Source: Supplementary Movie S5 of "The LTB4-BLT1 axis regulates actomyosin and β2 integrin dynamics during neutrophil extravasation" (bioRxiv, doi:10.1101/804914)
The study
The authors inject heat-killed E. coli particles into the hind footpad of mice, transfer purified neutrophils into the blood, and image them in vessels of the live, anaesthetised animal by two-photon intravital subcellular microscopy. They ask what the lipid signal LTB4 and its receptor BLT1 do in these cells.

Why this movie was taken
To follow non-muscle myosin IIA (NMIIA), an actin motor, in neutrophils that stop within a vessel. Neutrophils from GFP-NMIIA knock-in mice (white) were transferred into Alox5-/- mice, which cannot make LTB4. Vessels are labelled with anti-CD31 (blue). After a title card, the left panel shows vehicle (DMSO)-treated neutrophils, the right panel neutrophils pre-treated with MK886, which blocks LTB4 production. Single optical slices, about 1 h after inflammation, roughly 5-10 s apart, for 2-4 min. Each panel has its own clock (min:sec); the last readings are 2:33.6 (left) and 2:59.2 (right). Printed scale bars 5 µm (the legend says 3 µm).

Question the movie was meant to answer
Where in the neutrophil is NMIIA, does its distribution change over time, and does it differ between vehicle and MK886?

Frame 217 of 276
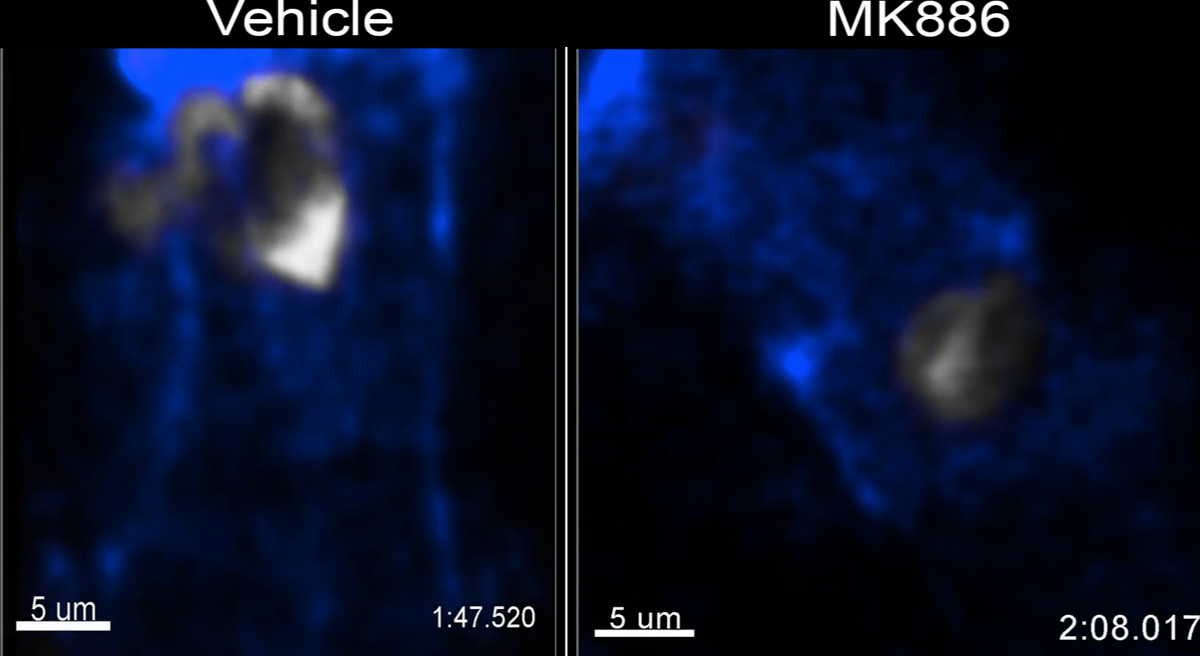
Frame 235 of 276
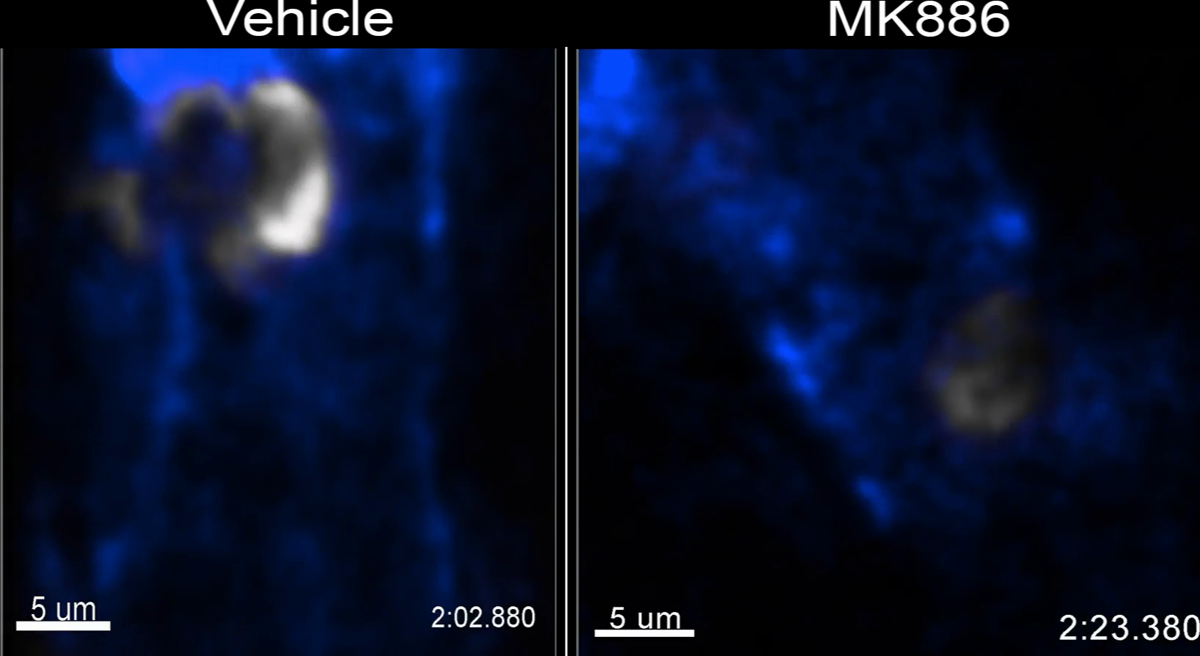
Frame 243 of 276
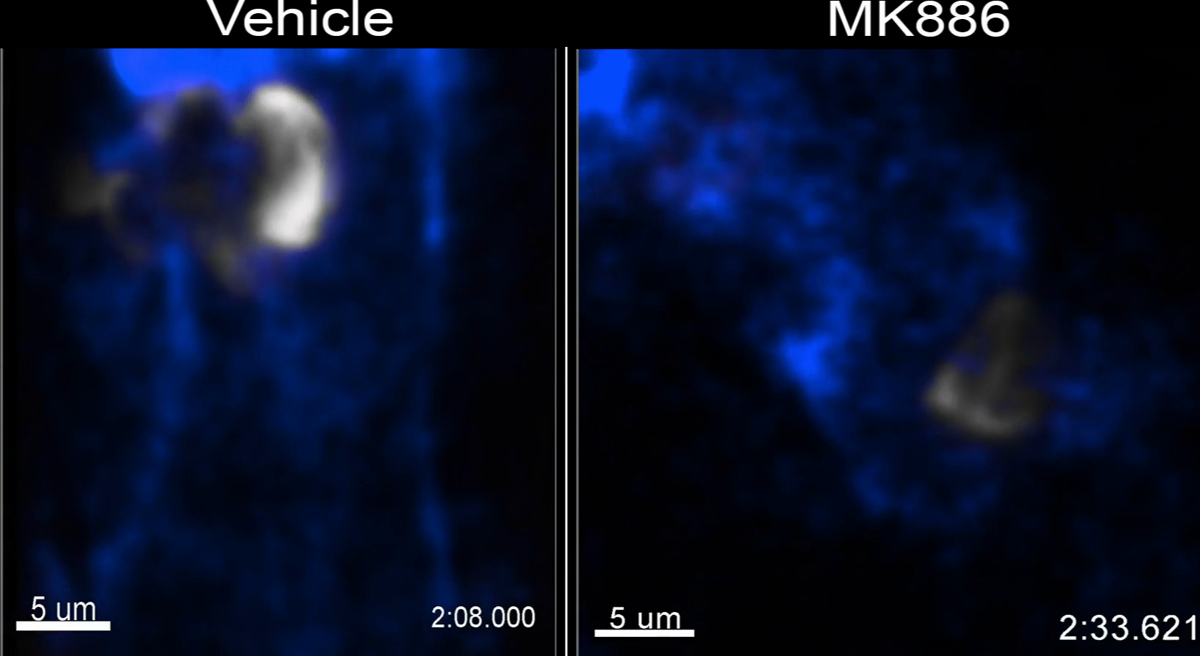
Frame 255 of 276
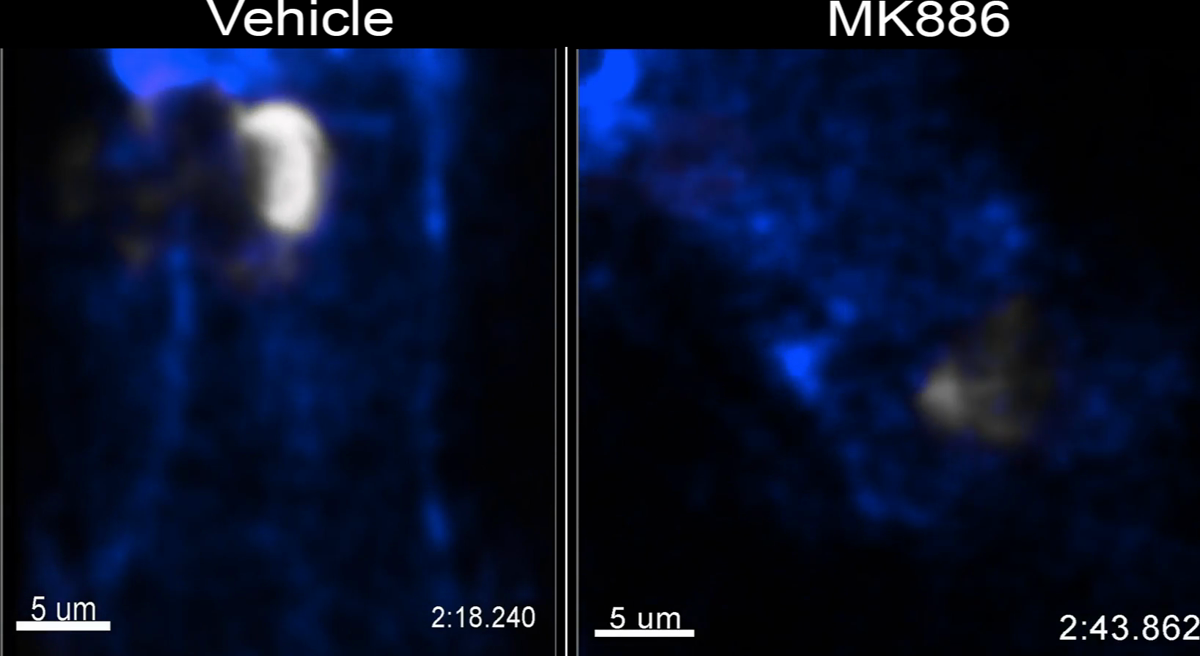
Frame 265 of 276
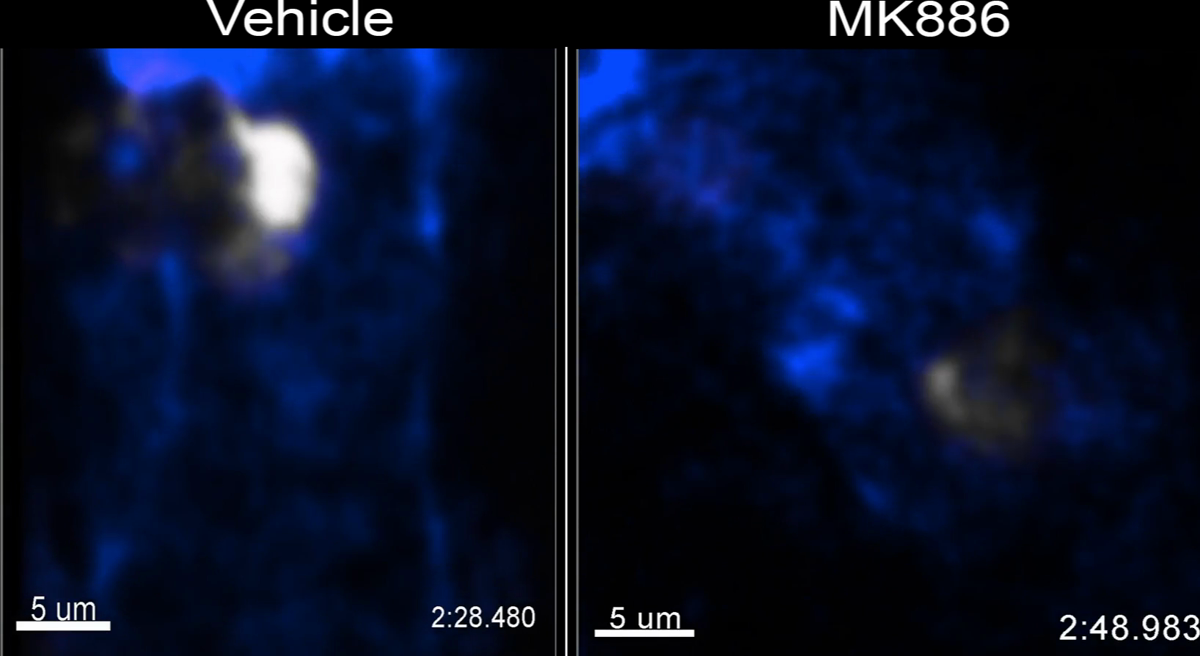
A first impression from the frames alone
A nucleus-sized myosin-poor space seems to move out of the body toward the wall as NMIIA closes in behind it. Seen: around 217-220 the body has a large dark pocket and the arch encloses only a small dark hole, roughly 2 µm across. By 228-235 the hole is about twice as wide while the body pocket narrows and greys. By 251-255 the pocket is filled with NMIIA and the dark space lies between the NMIIA bean and the wall. The loss and gain are complementary and take about 25 s. Inference: the nucleus may be passing toward or through the wall with a contractile cup behind it. Known from other work: nuclear passage is a limiting step in leukocyte transmigration, and myosin IIA can assist it. The nucleus is unlabelled, and CD31 signal lies in part of the space, so endothelium or a slice shift could look similar.

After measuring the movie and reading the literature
Myosin gathers behind a neutrophil leaving a vessel
In one of one neutrophils that could be tested, the motor protein myosin packed into a bright mass on the vessel side while a dim front pushed past the wall, but no nuclear stain was present and much of the dark gap first seen beside the wall carries vessel marker, so it cannot be called the moving nucleus.

The tests that would decide the nuclear claim cannot be run: there is no nuclear label, and the late z-stack is not in the movie. What follows is one cell and one late event.

The vehicle-treated neutrophil does pass the wall line. From 82 s a dim lobe crosses the CD31-marked left wall; by the end 43-49 µm² of its profile lies beyond and 76-78 µm² remains in the vessel. GFP-NMIIA gathers on the luminal side: the brightest 20 µm² holds 39-40% of the GFP at 92-97 s and 53% at 138-148 s, with cell area nearly constant and total GFP dipping at most 18%. Myosin behind a crossing cell is known from T cells and is drawn in the authors' own model, Fig. S4. Their figure of this cell stops at 0:56, so only the late measurements are new.

The stronger claim is that one nucleus-sized space leaves the body as myosin closes in. Some evidence favours it. A dark zone grows from 5 to 23 µm² at 97-118 s and shifts about 3 µm toward the wall. Over 92-128 s the arch side dims as the body brightens, r -0.62 to -0.70. The starting pocket and much of the late zone are poor in CD31, and late dark-zone GFP is above lateral blur, so part of it is cell.

Other evidence opposes it. The arch hole at 102-113 s has total blue of 105-119, against 30-40 in the undoubted internal pocket; the same place was a bright CD31 spot before the cell came. At 108-118 s about half of the dark zone is CD31-rich. A CD31 line separates arch from body at 82-108 s. So the cell probably bends round endothelium there, although anti-CD31 may also label neutrophils. Most body filling comes at 126-143 s, after most arch loss; half-points differ by 20-31 s in 9 of 9 ROI positions. The bright rear mass travels about 8 µm upward and merges with the front patch at 128 s, so retraction alone could fill the pocket. The zone later swings between 18 and 40 µm² from image to image, and the MK886 cell shows that dimming alone enlarges such areas.

A neater exchange occurs in the same cell at 51-77 s, when the rear body shrinks behind a narrow neck. It is likewise unlabelled.

Seen: partial wall crossing with rear myosin compaction, 1 of 1 cell. Untested: nucleus, pushing and mechanism.

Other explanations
1. Nucleus moves toward or through the wall ahead of a myosin cup, as the main cause of the dark space: about 0.2. For: ~3 µm shift, opposed signals at 92-128 s, CD31-poor pocket at the start and CD31-poor area late; T-cell precedent. Against: CD31 in the hole at 102-118 s, unstable size, bulk of filling late, no nuclear label.
2. Slice or tilt change as the main cause: about 0.2. For: one slice of a 2 µm-step stack; neighbouring slices of this cell differ strongly at 51 s; total GFP dips 18% and dark area jumps between single images. Against: vessel shift within 0.25 µm in x and y after 77 s, area nearly constant. Not tested in z.
3. Bleaching, display scaling, saturation: about 0.03.
4. Two overlapping neutrophils: about 0.02; the lobe grows continuously from the cell's side from 77 s.

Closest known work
Nearest: PMC3777879 (opened). GFP-MyoIIA gathers at the uropod in more than two thirds of transmigrating T cells, peaks as the cell squeezes through, and often cradles the nucleus; loss of MyoIIA blocks nuclear passage. Same: myosin behind the crossing cell, CD31-marked endothelium. Differs: T cells, cultured endothelium, nuclear stain. Left as new: one neutrophil, in a live vessel, with the late compaction measured.
PMC6250837 (opened): review; nuclear lobes enter barriers first, and Myh9 is needed for neutrophil crawling and transmigration (cites Barzilai 2017 and Zehrer 2018, neither opened).
PMC10431918 (opened): CD31 sits at the uropod of migrating neutrophils, so anti-CD31 may mark the neutrophil too.
PMC6581778 (opening of abstract only): F-actin in lymphocytes crossing in vivo.

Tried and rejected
My first version called the body and arch signals 'not anticorrelated'; that depended on the window and is withdrawn: r is -0.62 to -0.70 over 92-128 s and +0.14 over 102-154 s. The 4 µm shift to 133 s is cut to ~3 µm by 123 s, since the 133 s piece joins the extraluminal zone. Bleaching and xy drift: rejected. Lateral blur as sole source of late dark-zone GFP: rejected. MK886 as negative control: failed; its GFP-poor area rises from 0-2 to 5-8 µm² as the cell dims from ~75 to ~32, so a growing dark area can come from dimming or focus alone. S6 and S9 as repeats: labels unsuitable. The colour blend hides blue under bright GFP, so CD31 was compared only among low-GFP regions.

